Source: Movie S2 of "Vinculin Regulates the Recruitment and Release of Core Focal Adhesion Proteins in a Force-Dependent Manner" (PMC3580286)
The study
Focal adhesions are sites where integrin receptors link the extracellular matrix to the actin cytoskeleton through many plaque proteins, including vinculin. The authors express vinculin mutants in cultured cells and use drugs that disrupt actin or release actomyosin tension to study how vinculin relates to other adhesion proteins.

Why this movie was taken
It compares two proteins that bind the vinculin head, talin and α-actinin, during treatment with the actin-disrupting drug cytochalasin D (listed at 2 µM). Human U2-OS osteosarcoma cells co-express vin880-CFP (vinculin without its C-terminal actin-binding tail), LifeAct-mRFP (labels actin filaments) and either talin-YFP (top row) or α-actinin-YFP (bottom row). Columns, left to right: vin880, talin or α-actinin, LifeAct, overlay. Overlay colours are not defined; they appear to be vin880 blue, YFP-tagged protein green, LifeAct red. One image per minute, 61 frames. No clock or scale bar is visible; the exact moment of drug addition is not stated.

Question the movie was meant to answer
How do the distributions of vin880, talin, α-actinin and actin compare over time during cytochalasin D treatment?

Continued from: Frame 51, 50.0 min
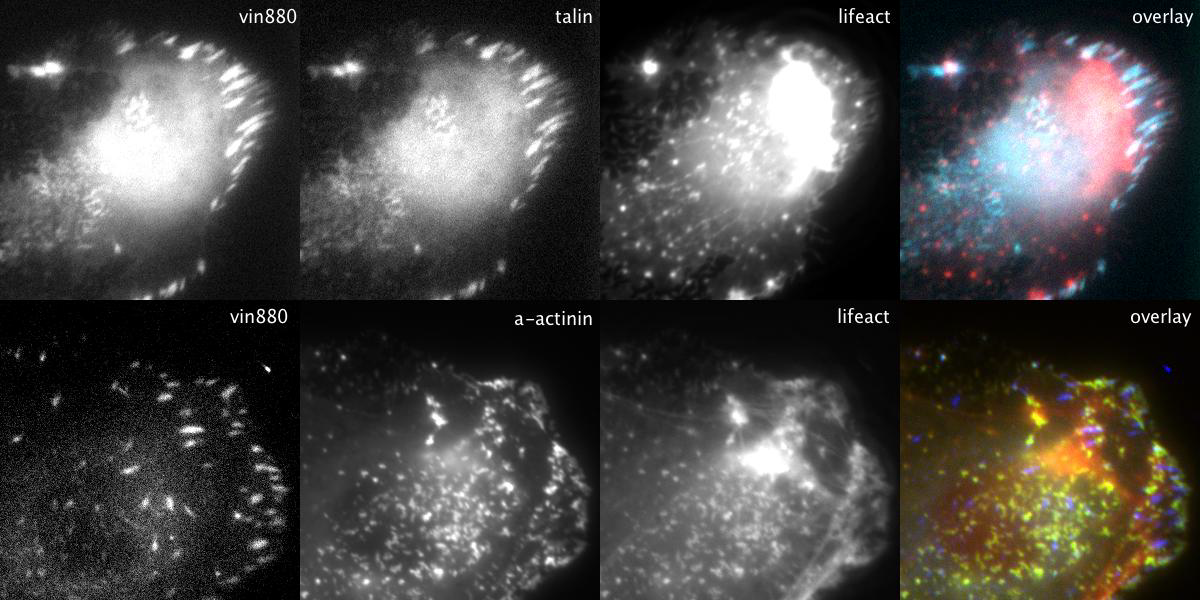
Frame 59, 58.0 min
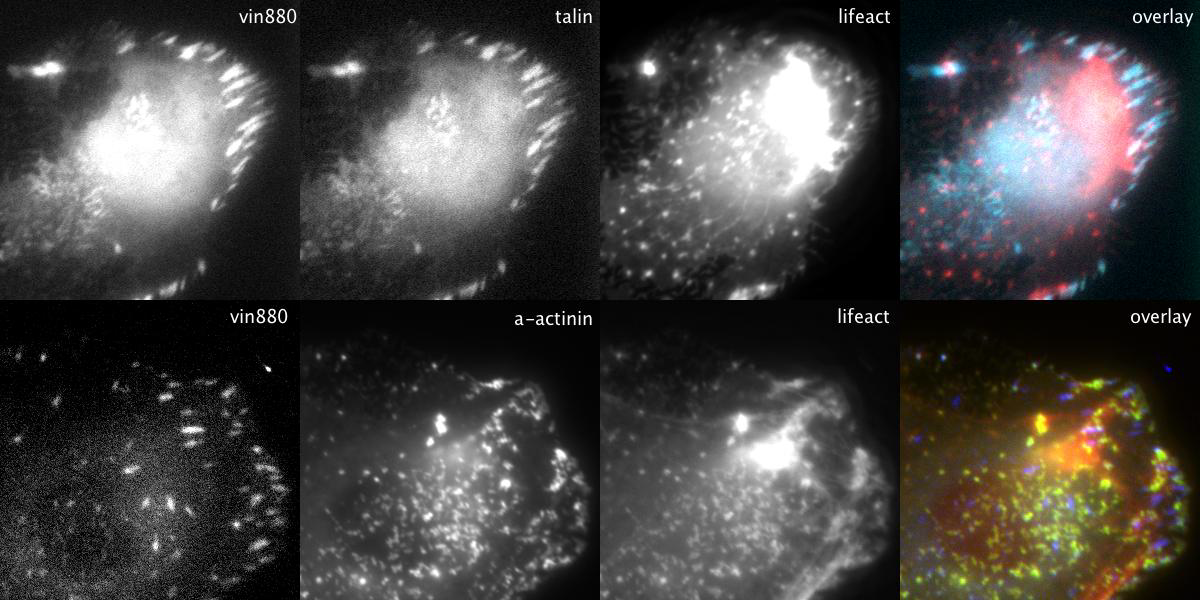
The second cell's surviving actin is still contracting, now reorganising along a new line. The strand from the LifeAct focus toward the right margin fades. Meanwhile, the mesh between focus and upper corner gathers gradually into a thicker, straighter band, opening space beneath the upper edge. The right marginal actin also shortens into a more isolated patch. The alignment I noted at 50 min along the first strand was therefore transient; residual myosin pulling probably shifts to whichever connections survive.

α-Actinin again moves with actin. Its puncta line up along the new band, and the interior clump that lost its thread shortens into compact, actin-rich blobs, as expected for a crosslinked fragment freed at one end. The vin880 adhesion formerly joined to that clump still carries a drawn-out tail at 54 min, which is gone by 56 min, as if the last pull on it were released. Other vin880 adhesions nearby keep their positions and shapes.

The talin cell changes little beyond slight reshaping of its actin mass. Vin880 and talin remain matched in stable outer adhesions about 40 min after the actin collapsed, supporting a shared integrin-side anchorage rather than attachment to bulk actin.

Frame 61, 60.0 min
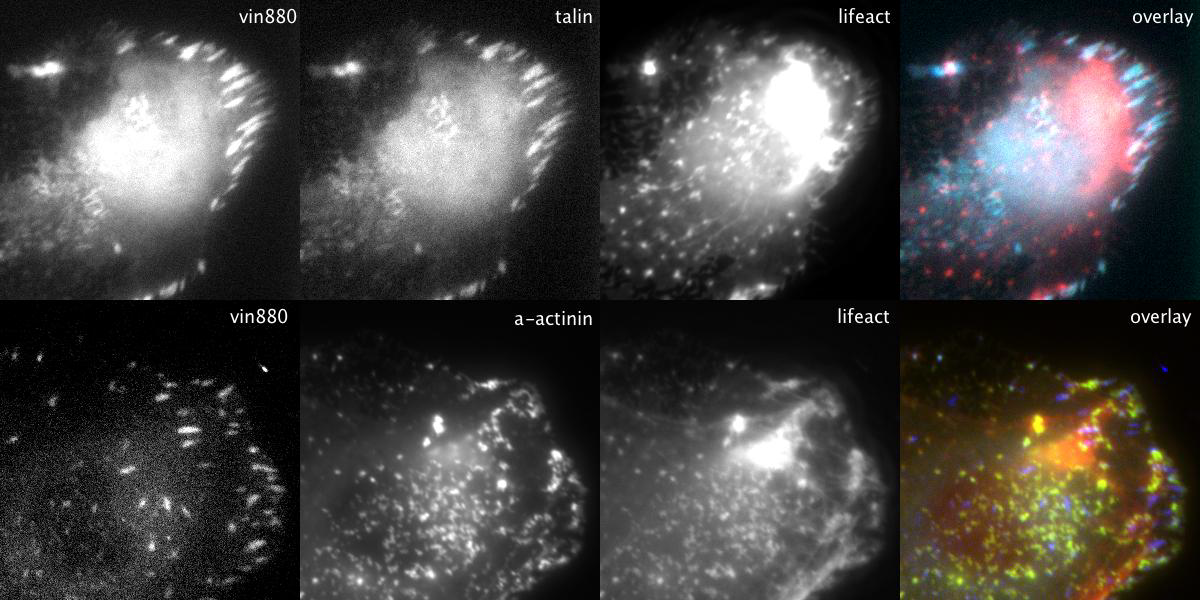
Neither cell starts anything new in these last two minutes; the system stays in a slowly changing, actin-disrupted state. In the second cell, the LifeAct focus and its band toward the upper corner reshape slightly, at most a faint continuation of the earlier contraction. α-Actinin remains in puncta, along that band and in the actin-rich blobs, while many vin880 adhesions stand apart from it. The adhesions left in the cleared patch are now faint, whereas those beneath the cell body stay distinct. In the talin cell, the actin mass and scattered foci barely change, and vin880 and talin still match in the outer adhesions.

The end state thus separates two vinculin-head partners: talin stays with tailless vinculin, whereas α-actinin mostly follows the collapsing actin. Integrin binding is the likely anchor, and vin880 may help hold talin there, which fits other work in which tailless vinculin recruited talin, and active vinculin kept binding it in cytochalasin D (PMC7039207). Without a cell lacking vin880, this movie cannot test that.

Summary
Integrin adhesions hold the matrix on one side and contractile actin on the other, and losing actin integrity shows which proteins belong to which side. At 0 min, vin880 and talin share adhesions where LifeAct bundles end, while α-actinin spans adhesions and actin fibres. Through 14 min, actin remodels but stays connected. α-Actinin leaves interior fibres yet sharpens at adhesions.

The talin cell's actin collapses abruptly between 14 and 15 min, the same minute in which actin puncta begin to multiply in the second cell. That cell's network starts tearing at 17 min and opens at 18 min, probably as myosin pulls on cytochalasin-weakened actin. Over the next minutes, actin gathers into masses and foci. α-Actinin retreats with it into puncta and actin-rich clumps, and by 26 min most of its adhesion streaks are gone. Slower contraction continues to about 58 min. Vin880 and talin remain matched throughout, and most large adhesions persist. Some do not: an upper-edge adhesion in the second cell loses about half its vin880 as the actin recoils and most of the rest by 26 min, and fine upper-flank adhesions of the talin cell lose both proteins together at 17–18 min. Adhesions elsewhere barely dim over this period, so this early loss is not bleaching. Integrin binding is the likely anchor of what remains.

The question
The movie answers the descriptive question clearly, for one cell per pair. Talin stays with vin880 after visible actin withdraws: the correlation of their fine patterns is 0.95 at 0 min and 0.92 at 60 min. α-Actinin separates from most vin880 adhesions (0.57 at 14 min, 0.26 at 26 min, 0.22 at 60 min) and follows actin (0.78 to 0.84), with some puncta remaining close to adhesions. Signal leaking between channels could inflate the talin match, but the second cell, with the same fluorophores, shows little sign of it.

It answers the mechanism only partly. Vin880 and talin do not need bulk actin to persist, but short hidden filaments are not excluded. Recoiling actin also pulls some vin880 away (18 and 27 min), so head-side attachments can carry force, perhaps through talin or α-actinin. No cell here lacks vin880 or carries full-length vinculin. In a companion movie of cytochalasin-treated vinculin-null cells, the adhesion signal of full-length vinculin fell to about a quarter by 30 min, while vin880 kept about two thirds (one cell each). Other work shows that tailless vinculin recruits talin, and that active vinculin still binds it in cytochalasin D (PMC7039207). Direct binding is not tested here, and drug timing is unknown.

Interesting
1. Actin fails suddenly after a long, mostly gradual phase (14–15 and 16–18 min). This could mean that weakening accumulates until a few anchors or crosslinks break and the rest follow. Companion cells also stay quiet for about 4–9 min in the drug before failing abruptly, so a lag seems general. The speed is clear; the cause is uncertain. Timed drug addition, faster imaging, traction force microscopy and blebbistatin pretreatment would test it.

2. α-Actinin becomes sharper at adhesions before leaving them (0–14 min). At four large right-edge adhesions it rises by about half to more than double, with a smaller LifeAct rise and vin880 nearly flat. It may concentrate on surviving bundles, or be recruited as tension rises. I am fairly sure of the enrichment, not of the cause. Myosin inhibition and an actin-binding-deficient α-actinin could separate these.

3. Adhesion fate differs by place: vin880 is lost early at the torn upper edge, a bar of actin draws a vin880 fragment off another adhesion at 25–27 min, and adhesions under the cell body hold. Small or newly loaded adhesions may have fewer integrin links. The losses are clear; the reason is a guess. Tracking many adhesions with labelled integrin and talin, sorted by size and age, would test it.

